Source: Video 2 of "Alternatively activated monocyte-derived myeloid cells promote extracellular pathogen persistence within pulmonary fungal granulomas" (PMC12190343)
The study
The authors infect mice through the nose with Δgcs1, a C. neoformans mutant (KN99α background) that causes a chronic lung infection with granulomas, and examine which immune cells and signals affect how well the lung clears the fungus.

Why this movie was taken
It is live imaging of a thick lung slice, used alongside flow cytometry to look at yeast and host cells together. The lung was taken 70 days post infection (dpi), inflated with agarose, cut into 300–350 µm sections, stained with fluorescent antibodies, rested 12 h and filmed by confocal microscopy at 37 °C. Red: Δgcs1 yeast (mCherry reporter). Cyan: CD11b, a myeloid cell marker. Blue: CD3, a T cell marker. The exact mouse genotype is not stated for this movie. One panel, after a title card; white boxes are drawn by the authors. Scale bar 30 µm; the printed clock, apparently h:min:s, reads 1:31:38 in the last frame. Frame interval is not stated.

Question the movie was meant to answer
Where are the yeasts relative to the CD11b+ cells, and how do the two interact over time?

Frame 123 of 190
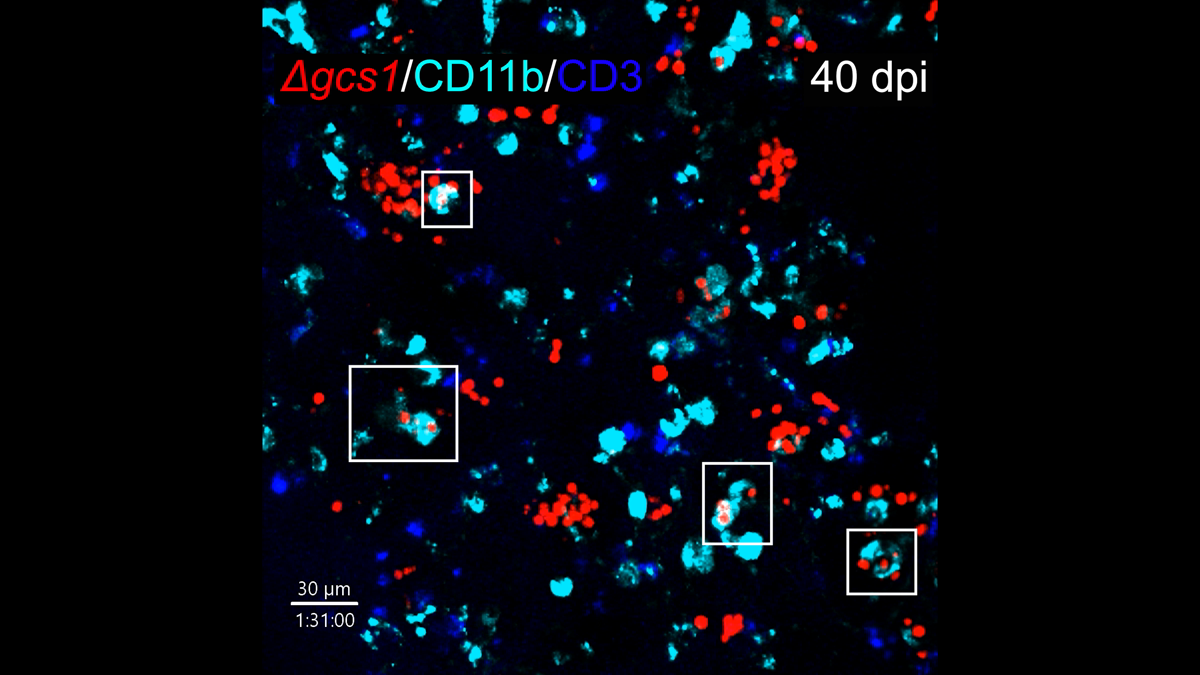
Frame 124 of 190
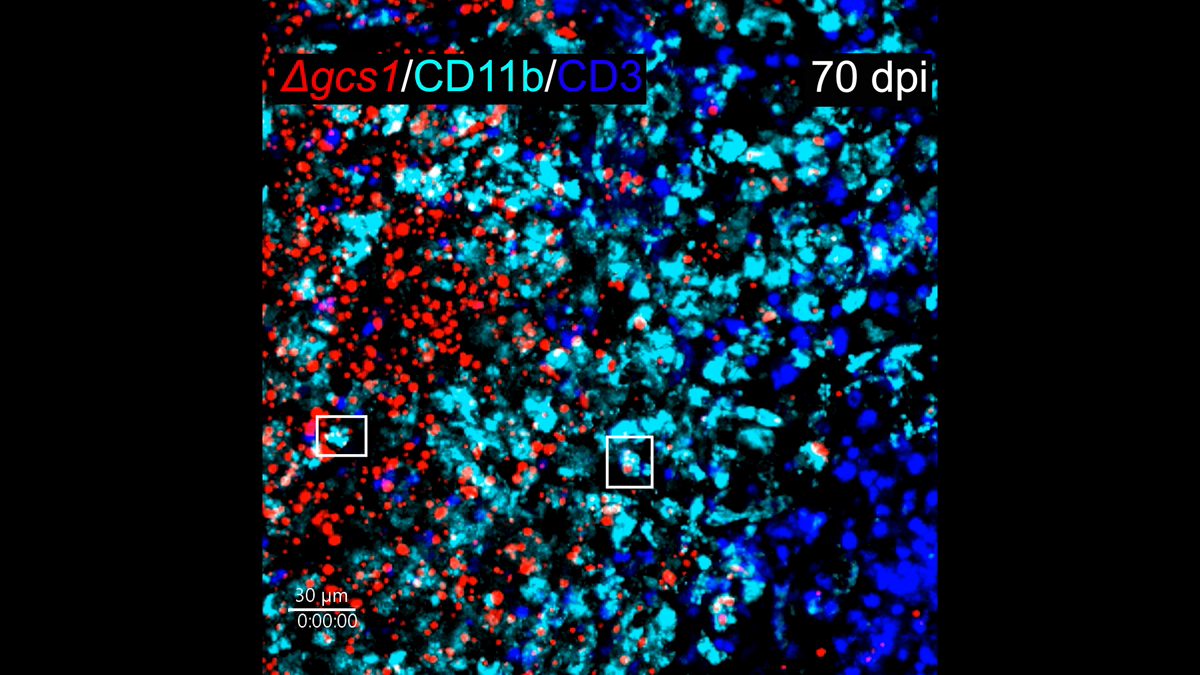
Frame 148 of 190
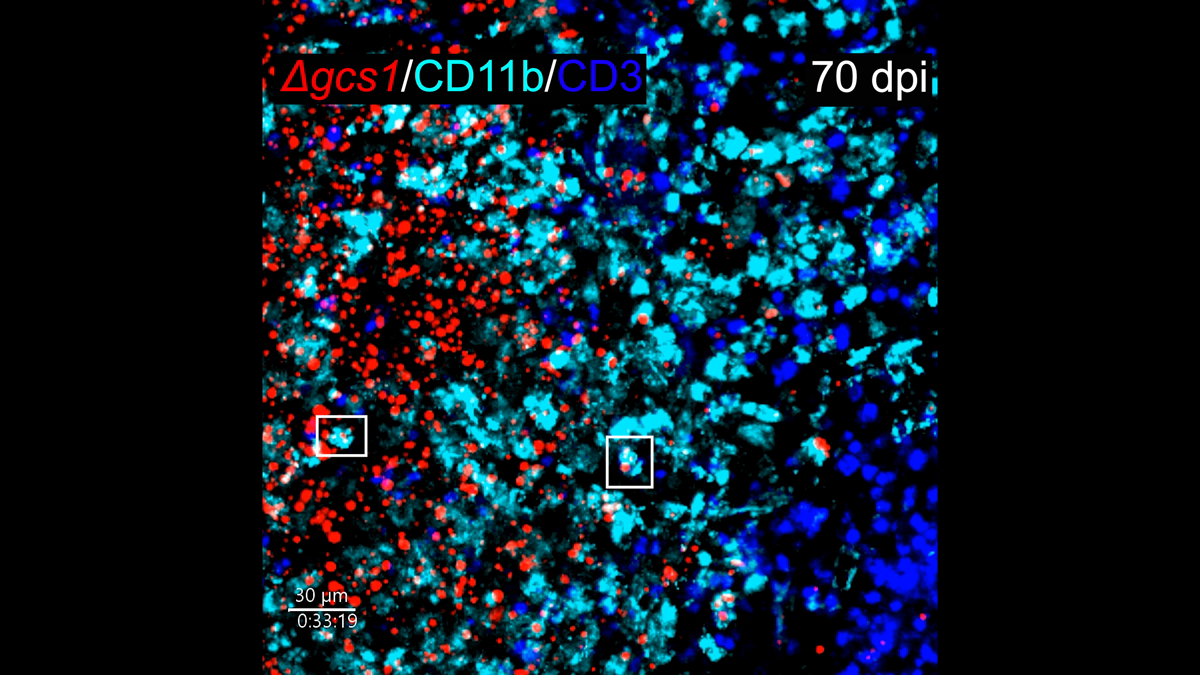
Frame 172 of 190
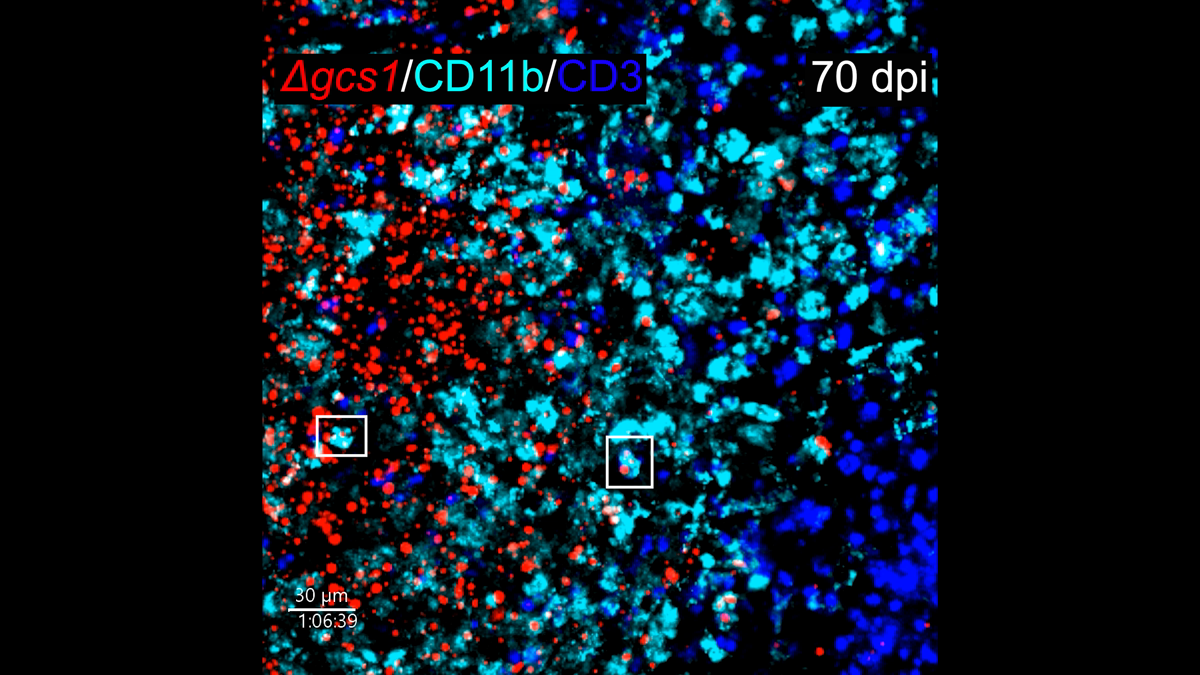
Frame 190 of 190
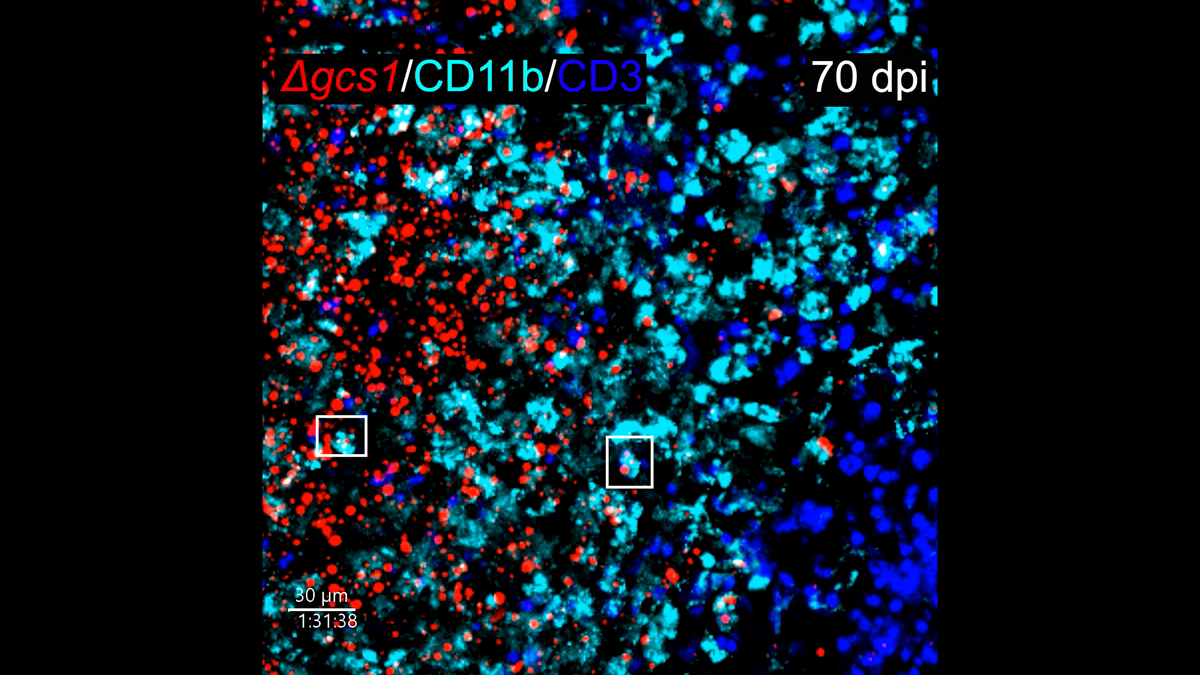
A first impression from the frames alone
A CD11b+ phagocyte retracts, tows a yeast about 16 µm through packed tissue, then rings it with CD11b. Earlier notes measured about 16 µm of travel at about 0.5 µm/min (nearly 1 µm/min at the fastest) while nearby yeasts hardly moved. CD11b then came to ring almost all of the yeast by about 1:25. Bind, haul, then cover is an unusual order compared with a phagocytic cup closing where it first binds, and it takes about an hour rather than minutes. Inference: actomyosin retraction drags a yeast bound through its capsule or complement, and engulfment is delayed until the yeast reaches the cell body. If common, this would let phagocytes rearrange fungus inside a granuloma.

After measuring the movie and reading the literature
Yeast travels beside a crawling immune cell
In a slice of chronically infected mouse lung, one yeast of 620 tracked travels about 25 micrometres, at first alongside a moving immune cell that meets a second one, and ends ringed by immune-cell stain; whether the cell really pulls it is not shown.

The strongest claim, that a separate cell carries the yeast, rests on 1 event, and its key test came out negative: before contact the steps of yeast and supposed carrier are not coupled (detrended correlation -0.02 in x, 0.09 in y). Small steps and pixel noise may hide coupling, so this does not disprove attachment, but attachment is not shown. Depth cannot be tested from the movie.

What is seen is a striking journey. Of 620 yeasts tracked at 70 dpi, one exceeds 15 µm: it goes about 25 µm, nearly straight, while the median is 1.6 µm. In frames 148-190 it covers 20-23 µm, more than reported.

The 'retracting lobe' is a second bright CD11b+ body for the first half hour, divided from the elongated cell by a dark gap that closes at about frames 150-152. Until then it and the yeast shift left by similar amounts, 6.3 and 5.7 µm, with a nearly constant offset. This body is the fastest of 47, and of four yeast-body pairs at moving bodies only this one moves together. A crawling cell with a yeast beside its rear fits best (0.55). But roughly 16 µm of the journey happens after the bodies join, when the carrier can no longer be followed. The bright edge and yeast then retreat together to about frame 170, which lobe retraction would also give; afterwards the yeast moves a further 5 µm into the bright area while the edge stays still. That could be uptake, hand-over to the second cell, or passage at another depth.

The ring is partly confirmed. Bright CD11b rises from a fifth to four fifths of the outline, a gain seen in 2 of 582 yeasts. Dimmer CD11b is around most of it all along, so 'bind, haul, then cover' depends on the threshold chosen.

There is no independent repeat. Video 1's 70 dpi overview is the same field. The 40 dpi part has 0 of 109 such movers; in Video 1's enlarged region none of four long movers viewed is clearly carried by a CD11b+ cell, and one has no visible carrier.

The source paper reports only rare CD11b/mCherry overlap. The nearest known behaviour is Neisseria riding and entering the rear of neutrophils. What remains new is a single candidate case with a fungus in lung tissue. Myosin, receptors and granuloma-wide rearrangement are untested. The raw Z stacks would show whether the gap is real in three dimensions and whether the yeast is outside the carrier as it moves.

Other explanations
Rivals 2 and 3 can hold together with the best explanation, so numbers need not sum to 1.
1. Original reading, one cell retracts a lobe and hauls the yeast in (0.2). Against: dark gap for about 35 min. For: after contact the bright edge retreats with the yeast (step r 0.51), which retraction of a joined mass would also give; a dim or out-of-plane bridge cannot be excluded.
2. Yeast already inside the dim rear of the carrier, or inside a dim cell, so the late ring is not engulfment (0.4). For: moderate CD11b around it throughout; at frames 160-168 CD11b behind the yeast is 74-98 against 53-58 at the same places about 13 min later. Against: dim cells overlap there; in other frames the comparison shows little or the reverse (85 versus 69 at 124, 75 versus 79 at 127, 91 versus 111 at 171).
3. Hand-over to the second cell (0.2). For: yeast moves inward from the edge at the junction after 170. Against: partners not separately labelled.
4. Yeast moved by an unlabelled cell or along a vessel, with CD11b at another depth (0.25, raised). For: no step-level coupling before contact; a red spot in Video 1 travels 28 µm with no visible carrier; CD31 signal beside the contact point. Against: similar displacement and near-constant offset for about 35 min, then joint retreat.
5. Drift, shear or track swap (under 0.03). Excluded by neighbours, straightness, small steps.

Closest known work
Nearest opened: PMC3174955. Neisseria stick to the rear of crawling human neutrophils, are transported, and can later enter there. Same: microbe carried at the rear of a myeloid cell, then possible uptake. Differs: bacteria bound by pili, purified cells on glass or epithelium, 0.15-0.20 µm/s, about 20 times faster. Left as new: only a single candidate case with a fungus, in a lung granuloma slice, with attachment unproven.
PMC6746390 (opened): neutrophil-to-macrophage shuttling of already engulfed conidia in zebrafish; bears on hand-over.
PMC1988836 (opened): rare transfer of C. neoformans between cultured macrophages, about 2% of infected cells; no towing in the passages read.
PMC4757829 (opened): C. neoformans and macrophages in zebrafish; no towing in the passages read.
Abstracts only: PMC3791455, macrophage filopodia hold E. coli before a lamellipodium lifts it, close to bind-then-cover; PMC8191298, modes of engulfment.

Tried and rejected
Drift, splices, repeats: rejected. First 40 dpi tracking picked up white box edges; with boxes masked, 0 of 109 over 15 µm. Other 70 dpi long movers, four viewed at 12.6 µm or less: no clear haulage by a bright CD11b+ cell; one lies within a dim CD11b+ cell. Step-coupling test for attachment before contact: negative. Raw position correlation 0.80 (0.94 after drift correction) rejected as proof, because two steady paths correlate anyway. Trailing-tail test: mixed. Carrier track after contact: fails; the a check full-length match is the stationary body. Split of the CD11b mask at frame 190 not used as evidence: the yeast's dark core could cause it. CD11c status of the bodies (not visibly green) is by eye at low resolution and not used.

